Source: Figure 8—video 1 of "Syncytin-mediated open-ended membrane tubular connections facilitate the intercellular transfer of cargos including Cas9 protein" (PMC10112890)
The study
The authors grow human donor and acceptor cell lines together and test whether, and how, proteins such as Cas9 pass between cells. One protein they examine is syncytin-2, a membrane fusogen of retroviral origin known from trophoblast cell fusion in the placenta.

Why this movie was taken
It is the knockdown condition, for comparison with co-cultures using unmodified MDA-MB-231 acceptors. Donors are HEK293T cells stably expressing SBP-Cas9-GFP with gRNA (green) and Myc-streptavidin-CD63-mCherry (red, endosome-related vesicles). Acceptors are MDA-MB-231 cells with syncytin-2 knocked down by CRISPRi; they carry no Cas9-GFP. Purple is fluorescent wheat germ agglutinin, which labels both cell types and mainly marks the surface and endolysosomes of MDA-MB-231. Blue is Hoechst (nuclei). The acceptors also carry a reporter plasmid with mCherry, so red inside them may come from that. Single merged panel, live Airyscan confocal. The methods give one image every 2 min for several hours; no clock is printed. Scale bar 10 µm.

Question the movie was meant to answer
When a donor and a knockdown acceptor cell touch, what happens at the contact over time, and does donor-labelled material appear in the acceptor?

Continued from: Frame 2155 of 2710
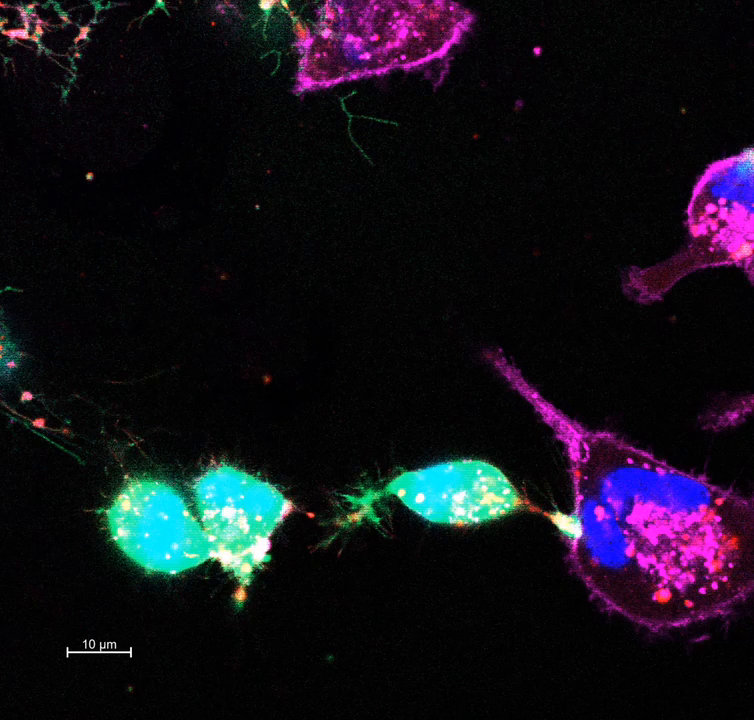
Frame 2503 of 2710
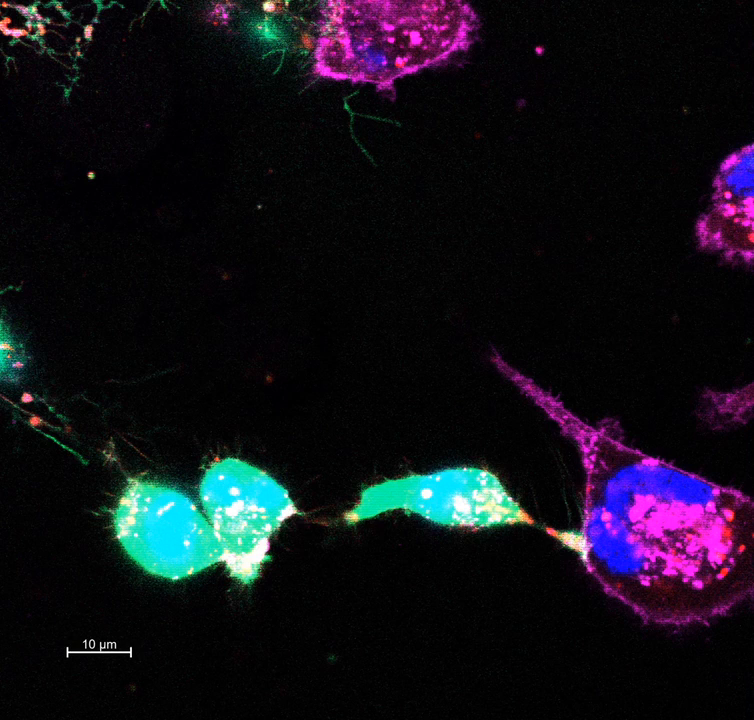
The donor is now stretched between two sides: still attached to the syncytin-2-depleted acceptor, it pushes a lobe back toward its old cluster. Its fan of rear filopodia gives way to a thick, Cas9-GFP-filled lobe about 6 µm long with few CD63 vesicles. The section rises as the lobe first appears, but its later filling and blunting look real, so cytoplasm probably flows into the anchored rear. Its tip almost meets a CD63-rich thread from the old neighbour; whether they touch is unclear.

At the front, the acceptor's flank shifts only 1–2 µm and the foot travels with it, narrowing to a taper. Adhesion therefore still transmits force, yet Cas9-GFP stops at the WGA-lined boundary and none is distinct among the acceptor's vesicles. The nuclear crease closes again in the higher plane, as expected for one folded nucleus.

The edge acceptor keeps its protrusion for most of the interval, then abruptly withdraws it by roughly 10 µm, probably after losing adhesion, leaving a rounded, ruffled margin. Pale donor-like material stays at its outer margin until that moment and is then out of view, so whether the overlapping donor process let go or merely left the field cannot be told.

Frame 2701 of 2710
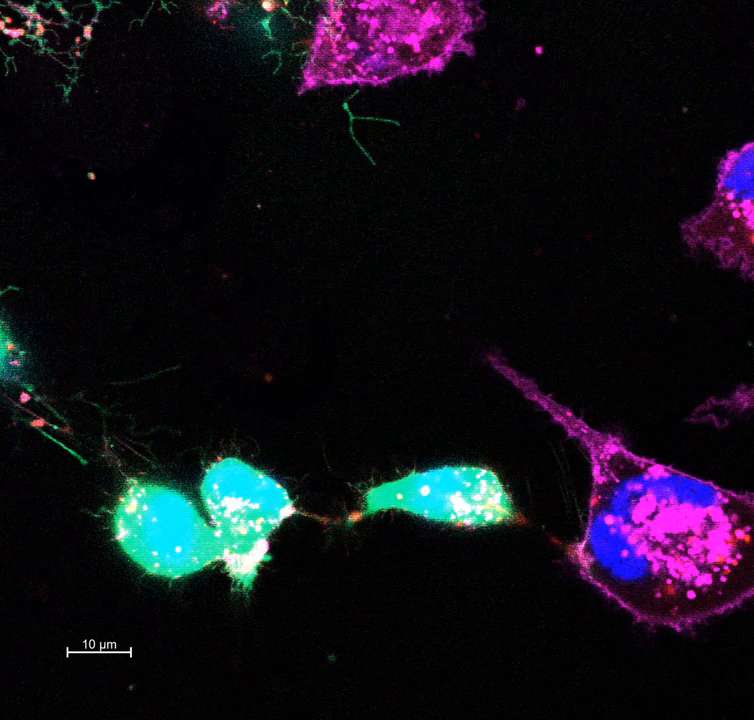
The donor stays suspended between its old neighbour and the syncytin-2-depleted acceptor, and the front contact still shows no opening. Its rear lobe persists: the blunt body draws back only about 1 µm, but the pointed tip loses Cas9-GFP and keeps CD63-mCherry, joining a CD63-rich thread that now appears to reach the neighbour. The backward extension has therefore stalled rather than collapsed; cytoplasm probably ebbs from the tip while the strand stays attached.

At the front, the acceptor's flank barely moves and keeps putting out small WGA-rich ruffles below the contact, but the foot loses most of its visible Cas9-GFP and the link dims. A similar dip midway partly recovered, and the plane is again lower, so much of this is probably the link leaving focus; real thinning is possible, and detachment cannot be judged. A few Cas9-GFP-bright specks appear briefly beside the foot, outside the flank, and none is seen to enter. The fading does not imply delivery: no distinct Cas9-GFP appears in the acceptor's cytoplasm or its shifting WGA/mCherry-positive vesicles.

The edge acceptor re-extends a ragged lamella.

Long, force-bearing adhesion was thus not enough for visible transfer here. That fits a need for syncytin-2, but testing it requires the unmodified acceptors.

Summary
HEK293T donors hold Cas9-GFP partly on CD63 membranes. To reach an MDA-MB-231 acceptor's cytoplasm, it would have to cross two membranes, which need a fusogen or another route to open. Each image is held for 10 file frames, so the file contains 271 images: about 9 h at one per 2 min, if abrupt focus jumps at 1541 and 1811 hide no pause. The whole field slides almost 10 µm, mostly before frame 1100, so movements are judged against debris on the substrate.

From frame 1, a donor process adheres to the flank of a syncytin-2-depleted acceptor, drawing out its membrane. The acceptor creeps away and the process follows (583). The donor then leaves its cluster, hauls its body forward (763–991), pulls in its rear behind a thin neck and broad contact (1333), and rounds up on a beaded link (1531). By 1801–1813 a thick neck ends at a nearly straight acceptor boundary. The foot later slides along the flank, leaving fibres, and the link stretches (2155); the donor extends a rear lobe (2503) that mostly persists. At 2701 the link is a dim, CD63-rich thread, partly because of focus. Contact probably bears tension, but the contents stay visibly separate.

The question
The movie answers partly. At the main contact, adhesion persists for most or all of the recording while both cells reshape, with no visible opening or transfer. Cas9-GFP stops at the acceptor's WGA-lined boundary, most clearly at 1813 and also at 583 and 1531. Overlapping labels at the tip fit pressed membranes. A few acceptor vesicles away from the contact have weak cores in the Cas9-GFP channel, one already at frame 1; earlier uptake, autofluorescence or overlapping bright labels could explain them, and none is seen to come from the contact. CD63-mCherry transfer cannot be judged, because acceptors have their own mCherry source.

In the paper's movie of an unmodified acceptor, a vesicle with a much stronger Cas9-GFP core moves inside the acceptor, yet its cytoplasm is not visibly filled either. Lack of diffuse Cas9-GFP therefore does not itself mark the knockdown. Small or out-of-plane transfer could be missed. The edge acceptor's Cas9-GFP-like material (583, 1813) is best read as a donor process crossing that cell, since it repeatedly continues past the cell's margin. The result fits a need for syncytin-2, but one pair cannot establish it.

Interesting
1. CD63 vesicles occupy about a quarter of the donor's area between nucleus and contact (1531, 1813, 2701), against less than a tenth behind the nucleus, even when the rear lobe was large (2503). Endosomes may polarize toward the acceptor without acceptor syncytin-2. Confident of the pattern in these planes, unsure of its cause; compare contacting and free donors in 3D, with microtubule disruption.

2. Donors leave branched, Cas9-GFP-containing fibres with CD63-rich beads, and a forked filament lies beside another acceptor from early on to the end. These could be retraction fibres or migrasome-like remnants offering another uptake route. Confident the fibres exist, unsure of their identity or uptake; stain tetraspanin-4 and add acceptors after removing donors.

3. The donor separates from its neighbours yet keeps its acceptor link (763–2155), so adhesion strong enough to bear load probably does not need normal acceptor syncytin-2 levels. Moderately sure, since knockdown may be incomplete. Syncytins need to be on only one of the two membranes, facing their receptor (MFSD2A for syncytin-2) on the other [PMC11444194], and donor syncytin-2 was not described as depleted. Measure recoil after laser-cutting links, with and without knockdown, and deplete syncytin-2 or MFSD2A on each side in turn.

